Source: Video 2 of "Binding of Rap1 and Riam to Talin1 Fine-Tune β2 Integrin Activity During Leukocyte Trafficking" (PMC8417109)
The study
The authors compare wild-type mice, mice with talin1 mutated in the Rap1-binding site of its F0 domain (Tln1 3mut), mice lacking the Rap1 effector Riam, and double mutants. They test how these routes of bringing talin1 to the membrane matter for β2 integrins in blood cells.

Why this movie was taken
It is one of four representative intravital recordings, one per genotype, of venules in the cremaster muscle of living mice 2 h after TNF-α injection into the scrotum. By the caption's order this file should be the Tln1 3mut mouse, but no genotype label is printed in the frames. Single greyscale panel; no fluorescent marker is described. The printed clock runs from 00:00 to 24:55; its units are not stated, but the frame count fits seconds and hundredths. Scale bar 30 µm.

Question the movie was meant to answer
How do leukocytes behave inside an inflamed venule of this mouse, and how do they interact with the vessel wall?

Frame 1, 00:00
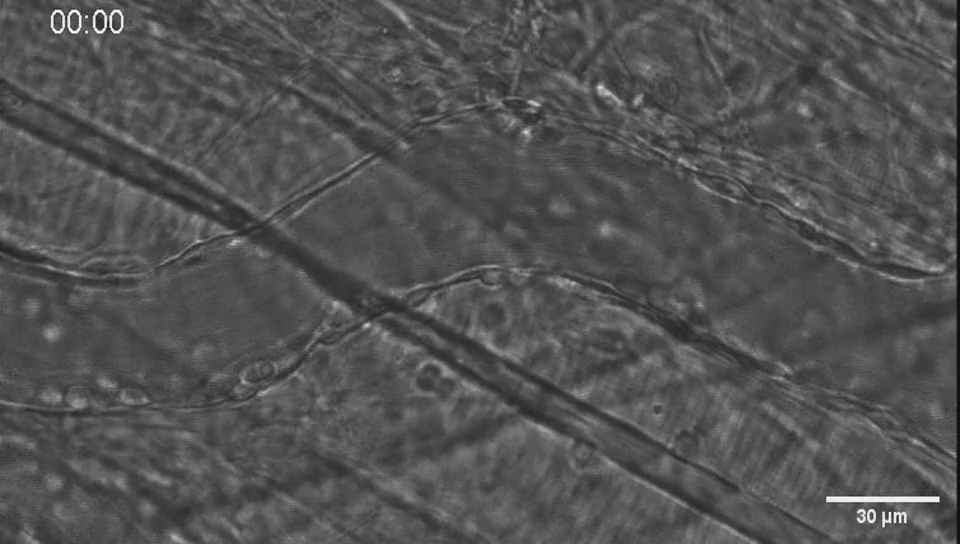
This is a venule in living cremaster muscle, about 35–40 µm wide by the scale bar, bounded by a thin endothelial wall and lying among muscle fibres whose sarcomeres show as cross-striations. A narrow tubular strand crossing it is probably a capillary or a connective-tissue or nerve fibre. Contrast comes from transmitted light alone, so cells are recognised by shape and behaviour.

From other work, two hours of TNF-α makes venular endothelium display P- and E-selectin, chemokines and ICAM-1. Selectins capture leukocytes, mostly neutrophils here, and let them roll. Rolling and chemokine signals then recruit talin1 to β2 integrin tails, switching LFA-1 and Mac-1 to forms that slow and arrest the cell. Rap1 can bring talin1 to the membrane directly through its F0 domain or through Riam. If this is the Tln1 3mut mouse, as caption order suggests, the direct route is impaired and Riam remains.

The vessel is already inflamed: several round cells, roughly 7 µm across, line the wall of one bend, while blurred bright bodies lie within the lumen, out of focus or moving. The otherwise smooth lumen fits red cells blurred by flow. One frame cannot separate rolling from firm adhesion; that needs displacement over time.

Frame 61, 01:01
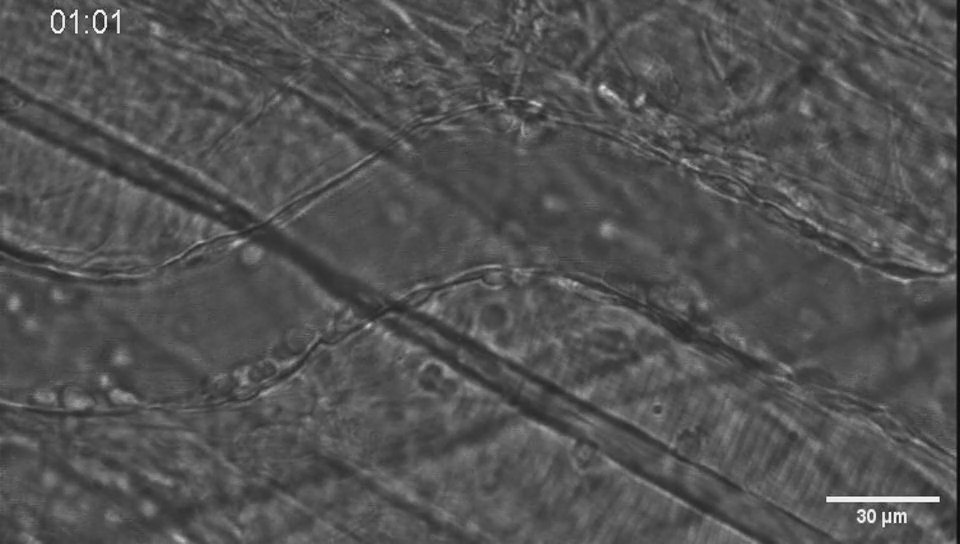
Leukocytes are being slowed by the inflamed endothelium and are collecting on it, with wall contacts ranging from mobile to nearly stationary. Near the lower wall, one cell travels about 20 µm from the bend toward the established group, as expected for rolling. Two lumenal cells shift about 5 µm the same way and wall cells 1–3 µm, while muscle and vessel wall stay put; flow is therefore probably in that direction. More cells now line the bend, and one sits beside the upper wall near the crossing strand, moving only about 2 µm.

The clock carries at 60 and advances about one unit per frame, so it probably counts video frames rather than seconds. The tissue jolts at about 00:20 and 00:42, and breathing every 22 s would be implausible, whereas at 25 frames per second it is one breath in about 0.9 s. On that reading these 61 units last 2.4 s. The mobile cell then rolls at about 8 µm/s and the others at 0.4–2 µm/s, which is slow rolling in the range reported for TNF-α-treated cremaster venules (mean 3.4 µm/s in control mice, PMC4411303). Selectin bonds plus partly activated β2 integrins could produce this, though the genotype is unconfirmed.

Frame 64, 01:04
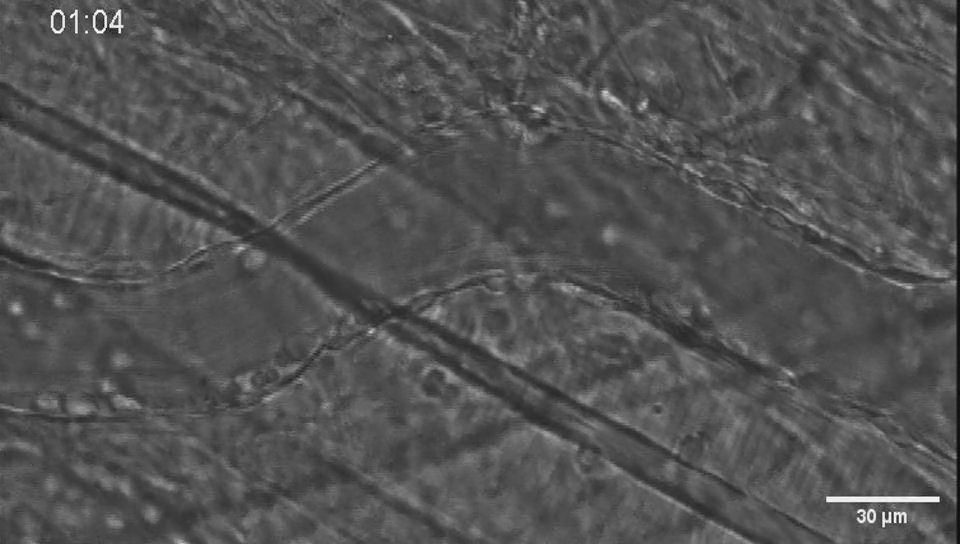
The leukocytes stay put on the inflamed endothelium over these three clock units (about 0.1 s), while a jolt moves the whole tissue. Vessel wall, crossing strand, wall cells and distant muscle all shift together by roughly 1.3–1.6 µm, so the venule is carried with the muscle and is not itself deforming much. The movement comes 22 units after the last one, which fits breathing; jagged wall outlines are motion blur.

Wall-lining leukocytes and the cell under the upper wall keep their places relative to the endothelium, apart from the overlapping cells at the bend, which are too indistinct to track. The two bright lumenal cells move with the wall, so they are probably attached to its out-of-focus roof or floor. Their earlier drift, all one way, is then slow rolling and still points downstream. Holding position against flow would fit bonds to selectins and β2 integrins, but so short a window cannot separate arrest from slow rolling.

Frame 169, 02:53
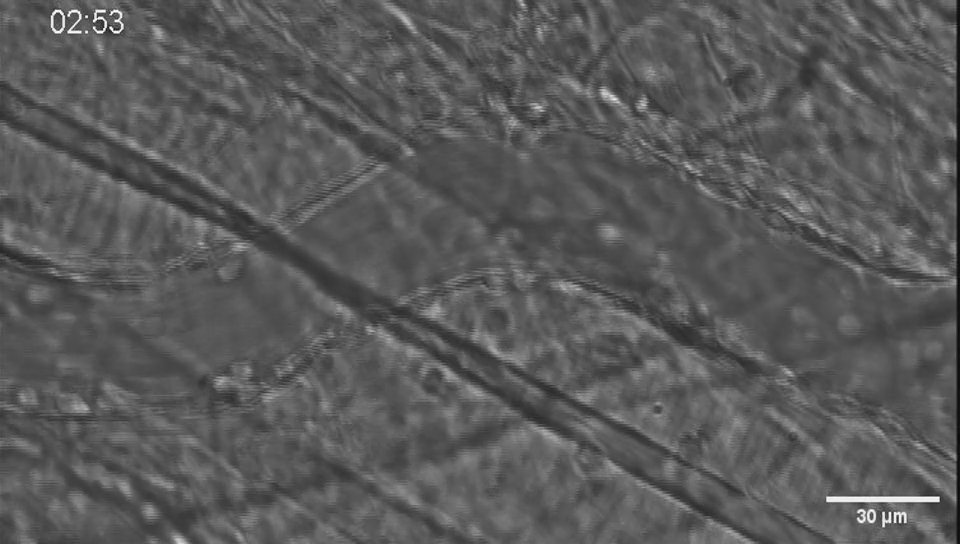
The leukocytes remain in contact with the endothelium but most are moving slowly along it, so their stillness over the previous interval reflects only its shortness. The cell under the upper wall moves about 7 µm in 109 clock units (4.4 s, or roughly 1.6 µm/s). A cell at the bend first covers about 5 µm in 20 units (6 µm/s), then slows and comes to lie against the cell ahead. In the lower-wall group some cells advance 4–6 µm, while one round cell moves only about 2 µm (0.5 µm/s) and is close to arrested.

Cells on both walls drift the same way relative to stationary muscle, which again favours flow in that direction. Such slowing fits β2 integrins adding to selectin bonds, though crowding may also have braked the bend cell. Above 1 µm/s and always downstream, this is better read as slow rolling than as intraluminal crawling; cell rotation cannot be resolved here. In other work, slow rolling in TNF-α-treated venules depends on E-selectin, LFA-1 and Mac-1 (PMC4411303). No cell is seen crossing the wall. The tissue jolts again at 02:53, blurring final positions.

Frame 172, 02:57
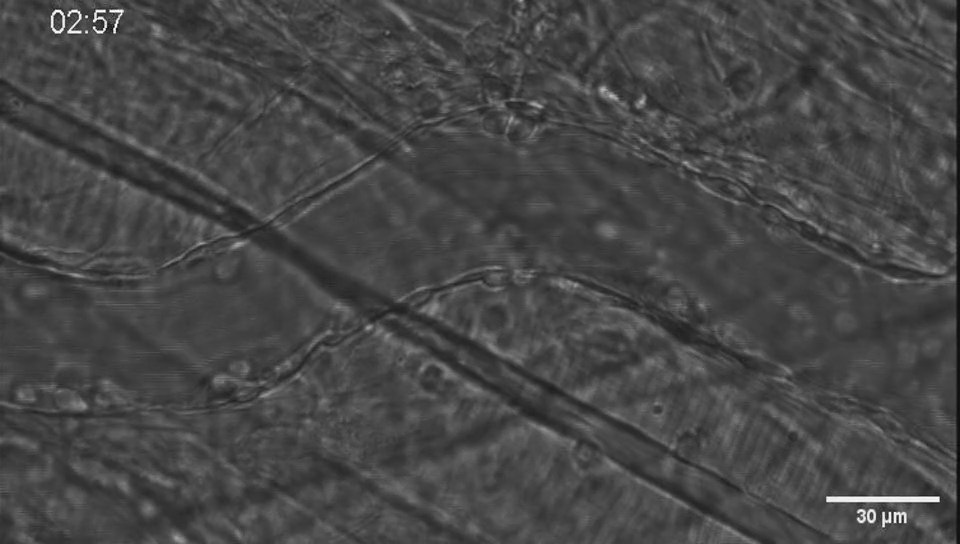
The leukocytes hold their places over these four clock units (about 0.16 s) while the tissue comes back to rest after its latest jolt, so the sharper walls reflect tissue settling rather than new adhesion. The cell under the upper wall near the crossing strand shifts by less than 1 µm, and the bright out-of-focus lumenal cells stay within about 1 µm. At the roughly 1.6 µm/s seen earlier, only about 0.3 µm would be expected, so this interval cannot separate arrest from slow rolling.

The steadier view shows the cells at the bend as a small cluster against the endothelium, with the larger group still lining the wall beyond it. Persistence of these contacts says little about bond strength, because the cells are carried along with the wall.

Rounded bodies are also clear at the crests of both walls. On the lower crest they appear within or just outside the wall; they could be endothelial nuclei, pericytes or leukocytes, and no crossing is visible.

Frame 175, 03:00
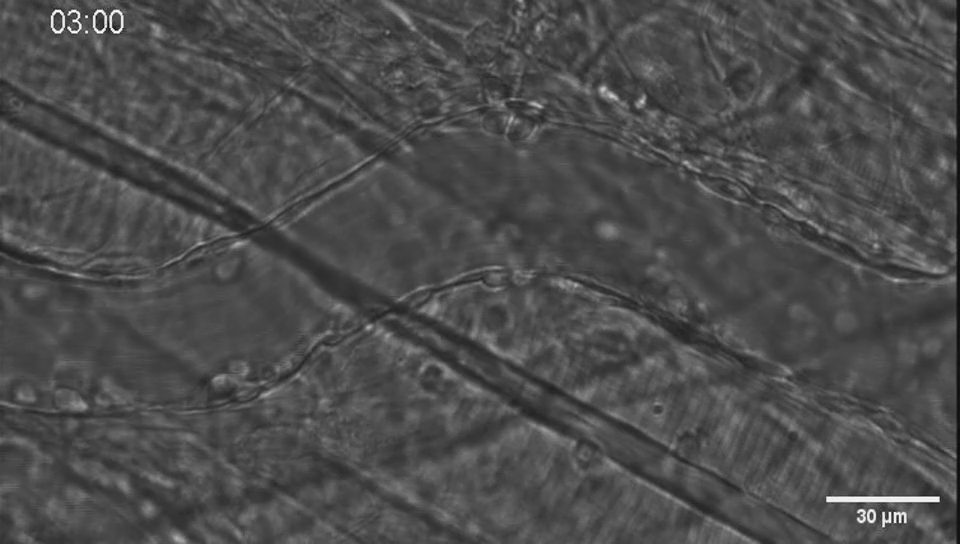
The leukocytes stay attached to the endothelium without measurable progress over these three clock units (about 0.1 s). Both cells in the bend cluster, the lower-wall group and the cell under the upper wall keep their places to within about 0.5 µm, and the bright lumenal bodies also stay put. With the vessel wall now still, this fits continued wall contact, but slow rolling at 1.6 µm/s would cover only 0.2 µm.

One lower-wall cell is not round: in both frames it is teardrop-shaped, its narrow end lying on the endothelium and pointing toward the bend, upstream if the inferred flow direction is right. This could be an adhesive tether or tail holding the cell against drag, or a polarised crawling cell, though an overlapping neighbour could mimic it. Lumen texture, meanwhile, differs between frames, probably because blood continues to pass these anchored cells. No cell is seen crossing the wall.

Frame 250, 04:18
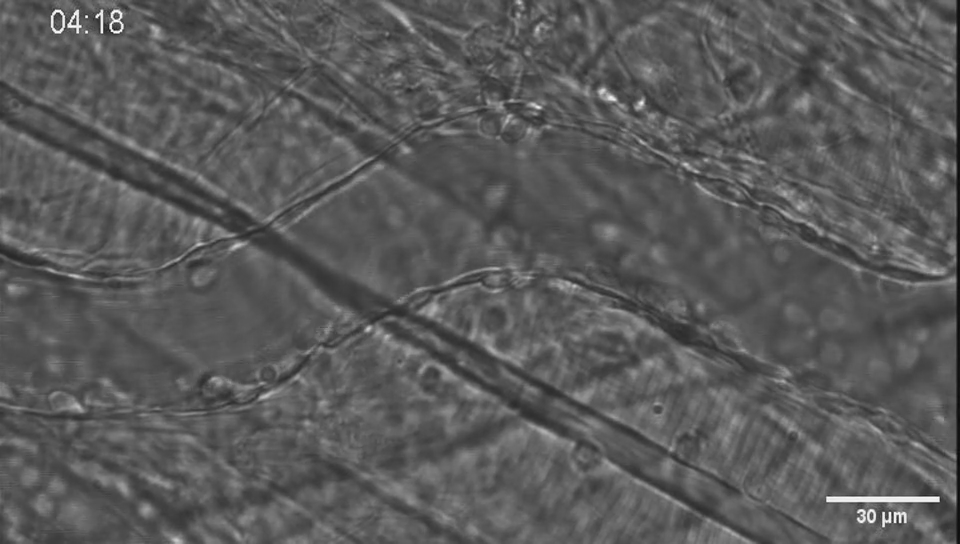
The leukocytes are splitting by how firmly the endothelium holds them, from near arrest to slow rolling. The cell under the upper wall moves about 6–7 µm in 78 clock units (3.1 s, roughly 2 µm/s), again in the inferred flow direction and without clear stops, so its stillness at 03:00 reflected the short window.

At the bend, the leading cell advances only about 2 µm, while its hazier neighbour appears to pass over it, gaining roughly 9 µm by 03:53 (4 µm/s) before becoming hard to follow. Contact alone did not trap that neighbour, so crowding is a weaker explanation for braking here. It may have been on a different depth of the wall, with fewer or weaker bonds.

The teardrop cell moves only about 1 µm (0.3 µm/s) and keeps its tail upstream throughout, which makes chance overlap less likely. A 7 µm cell would turn only a little over 1 µm, so the fixed shape cannot exclude very slow rolling. Probably β2 integrins, with some talin1 still recruited, help anchor it, though neither is visible. No cell is seen crossing the wall.

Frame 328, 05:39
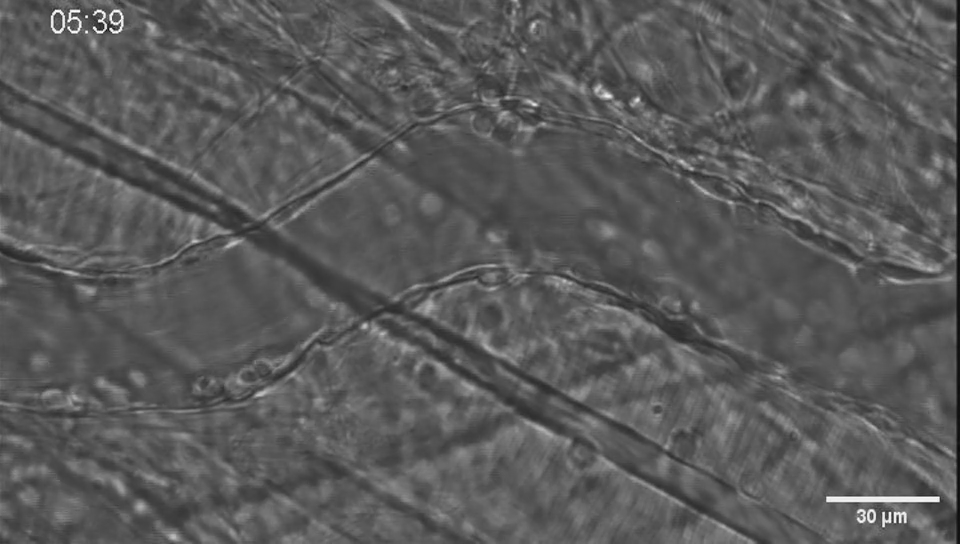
The endothelium partly loses its hold on one leukocyte and then brakes it again. The upper-wall cell, slightly drawn out toward its upstream side, moves only about 2 µm from 04:18 to 04:46. It then speeds up, covering roughly 13–15 µm between 04:58 and 05:11 (about 0.5 s, so near 27 µm/s), and slows to about 6 µm/s as a rounder body still near the wall. Its unbroken path shows one cell that probably broke adhesive bonds and skipped on selectins until new bonds formed. A breathing jolt at about 04:47 shortly precedes the slip, but many earlier jolts released nothing.

Elsewhere, adhesion is more durable. The teardrop cell moves only about 3 µm in 81 clock units (1 µm/s), while a hazy cell leaves the bend cluster, travelling about 12 µm (nearly 4 µm/s). Two cells now sit close together just upstream of the leading bend cell. Unstable β2-integrin bonds would fit weakened talin1 recruitment, but selectin-dominated rolling in wild-type mice can look similar. No cell is seen crossing the wall.

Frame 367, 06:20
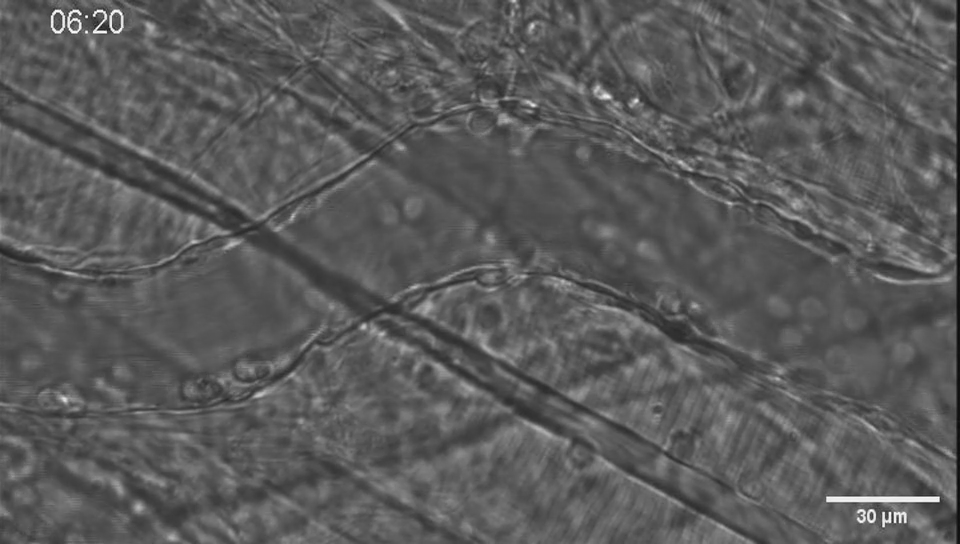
The endothelium re-engages the leukocyte it let slip earlier. The rounded upper-wall cell covers about 5 µm in the first 28 clock units (4–5 µm/s), then under 1 µm in the last 13, roughly its original pace. This braking without a neighbour ahead points to new adhesive bonds rather than crowding, probably selectins plus some active β2 integrin. Meanwhile a small round cell rolls toward the upper crest, covering about 18 µm in one second, so weakly and strongly braked cells share the venule.

At the bend, the leading cell barely moves, while the rear cell of the trailing pair moves about 3 µm. The middle one advances, then is no longer distinct as a gap opens behind the leader, which looks broader; it has probably come to overlap it. The firmest lower-wall cells move only 1–2 µm.

On the upper crest, one of two rounded bodies, which had been inching downstream, disappears after about 06:07, so it was probably a lumenal leukocyte. A smear beside the wall about 55 µm downstream appears by 06:17. If it is this cell, it was released into the flow and recaptured within about half a second; it could also be a new arrival. No cell is seen crossing the wall.

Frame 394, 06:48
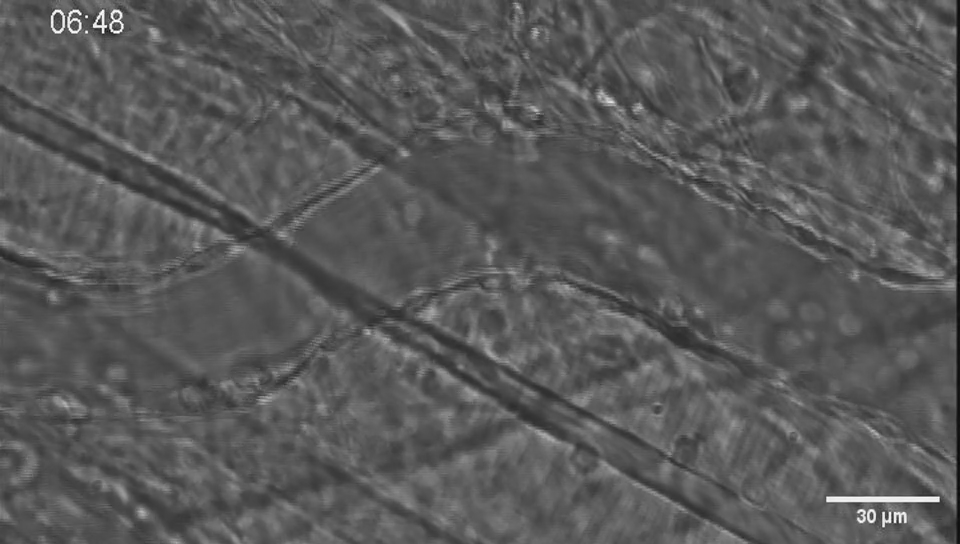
The endothelium holds most leukocytes while letting a few roll. Above the lower-wall crest, a slightly out-of-focus rounded leukocyte, about 7 µm across, moves roughly 4–5 µm in the inferred flow direction by 06:42, in just under a second (about 5 µm/s). Selectin bonds helped by some active β2 integrin would probably brake a cell this strongly. The oval body in the wall beside it stays fixed, favouring an endothelial nucleus or pericyte, although an arrested leukocyte is possible.

At the bend, the leader hardly moves while the trailing cell moves about 2–3 µm, narrowing the gap. The remaining upper-crest body also holds its place. The downstream smear seen at 06:20 continues along the upper wall, moving about 5–7 µm toward the crossing strand as it fades, so that cell is held by the wall and not swept away. The small fast cell reaches the upper crest, slowing somewhat to about 14 µm/s.

By 06:48 the tissue is jolted again, so the final blurring does not show detachment. No cell is seen crossing the wall.

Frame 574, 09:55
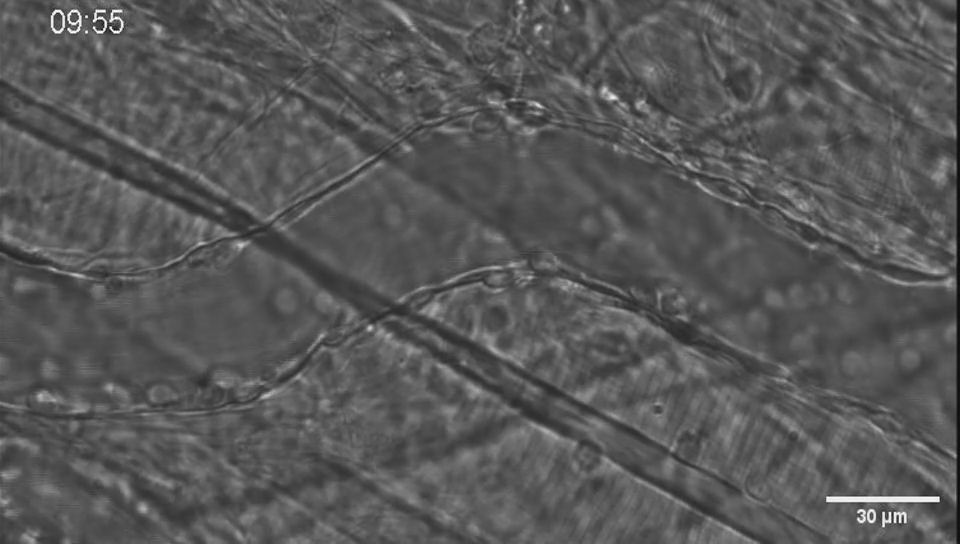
The endothelium is now holding its leukocytes at very different strengths. The bend leader, nearly arrested before, now moves steadily downstream, about 9 µm in 187 clock units (7.5 s, 1.2 µm/s). The two cells behind lag, so a gap opens. The teardrop cell advances only about 3 µm (0.4 µm/s), and a cell between it and the leader hardly moves. Such slow, smooth movement fits strongly braked rolling. The leader moving off is probably continual bond turnover, not lasting arrest.

New cells are also being captured. By 08:53 a round cell lies under the upper wall beside the crossing strand. It covers about 10 µm by 09:24 (8 µm/s), then slips along the wall on an unbroken path of about 31 µm to the trough by 09:55 (25 µm/s). Another joins the lower crest, arriving in a quick slide of about 18 µm by 08:50 and then staying within a few micrometres. Two round cells appear mid-lumen, probably on the vessel's roof or floor.

Selectin capture therefore works, while β2-integrin braking looks uneven; one vessel cannot assign this to genotype. No cell is seen crossing the wall.

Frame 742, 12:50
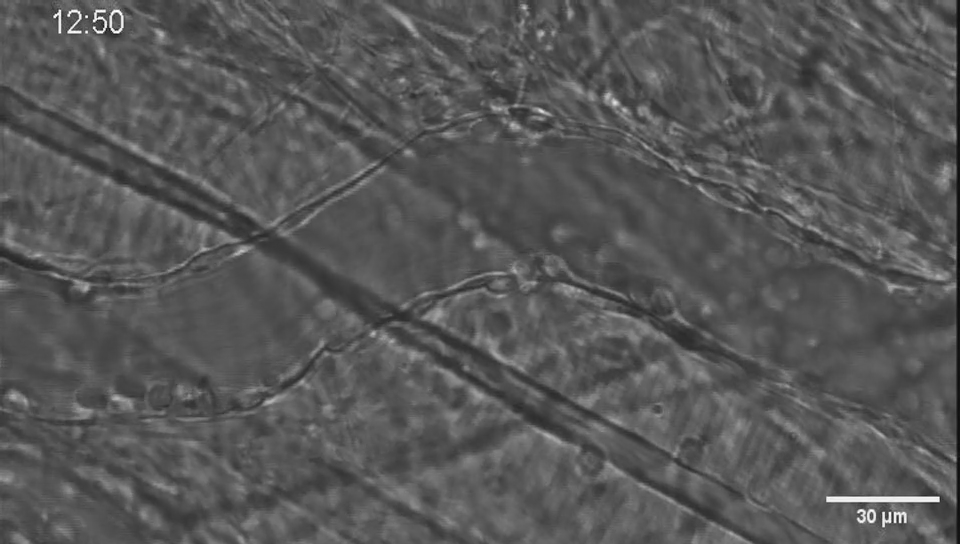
The endothelium is still braking leukocytes unevenly, so cells catch up with one another and bunch. The upper-wall cell that slipped to the trough at 09:55 keeps going for about 19 µm, then brakes from roughly 28 to 4 µm/s by 10:26 as it comes alongside a slower cell. The bend leader covers about 8 µm by 11:23 (roughly 2.3 µm/s) until it meets the cell ahead; the touching pair then advances only 2–3 µm in 87 clock units (0.8 µm/s), so here contact probably does slow the follower. The teardrop cell, nearly still until 10:55, then moves about 7 µm (1.5 µm/s) without detaching, so it is not permanently arrested. Its sliding anchor fits adhesive bonds breaking and re-forming under drag.

Capture continues. A round cell distinct under the upper wall by 11:51 covers about 19 µm in 31 units (15 µm/s), then about 9 µm in 28 (8 µm/s), as expected for selectin rolling increasingly braked by β2 integrin. A lone round cell behind the pair at 12:50 has probably just left the bend cluster. No cell is seen crossing the wall.

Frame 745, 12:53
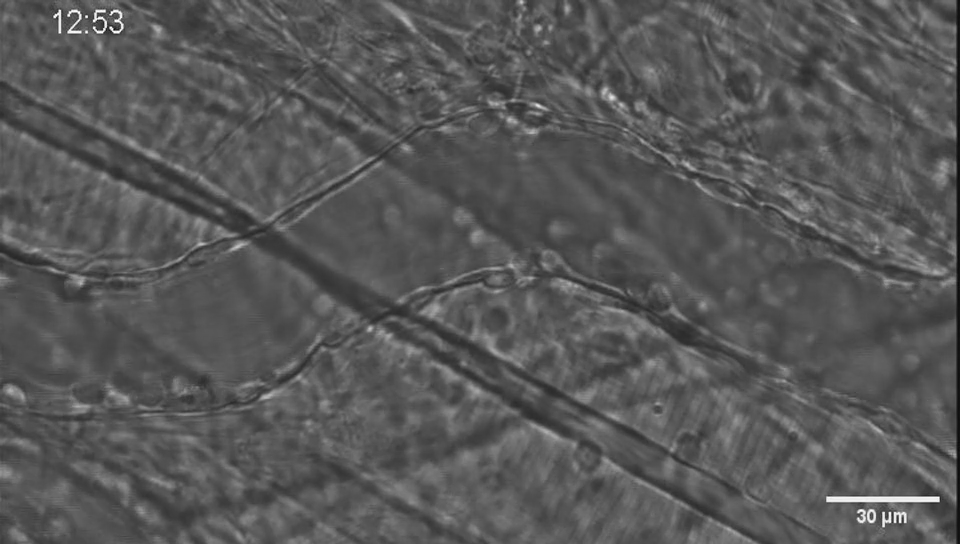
The leukocytes keep their grip on the endothelium over these three clock units (about 0.1 s) while the tissue is jolted. Both walls, their attached cells and the surrounding muscle shift together, the vessel by about 1.4–1.6 µm and the muscle by about 1.1 µm. Measured against the fixed oval body in the wall, the round cell at the lower crest and another on the slope just upstream hold position to within about 0.5 µm. That is too short a window to exclude the 1–2 µm/s slow rolling seen earlier.

Both cells taper along the wall on their upstream side, as the teardrop cell did. The tapers could be rear adhesive tethers loaded by drag or the trailing ends of crawling cells, although endothelium curving past the cell could look similar.

More rounded lumenal bodies look distinct, and some cells in the lower-wall group less so. The vessel has probably also shifted in depth, so this should not be counted as new capture or detachment. No cell is seen crossing the wall.

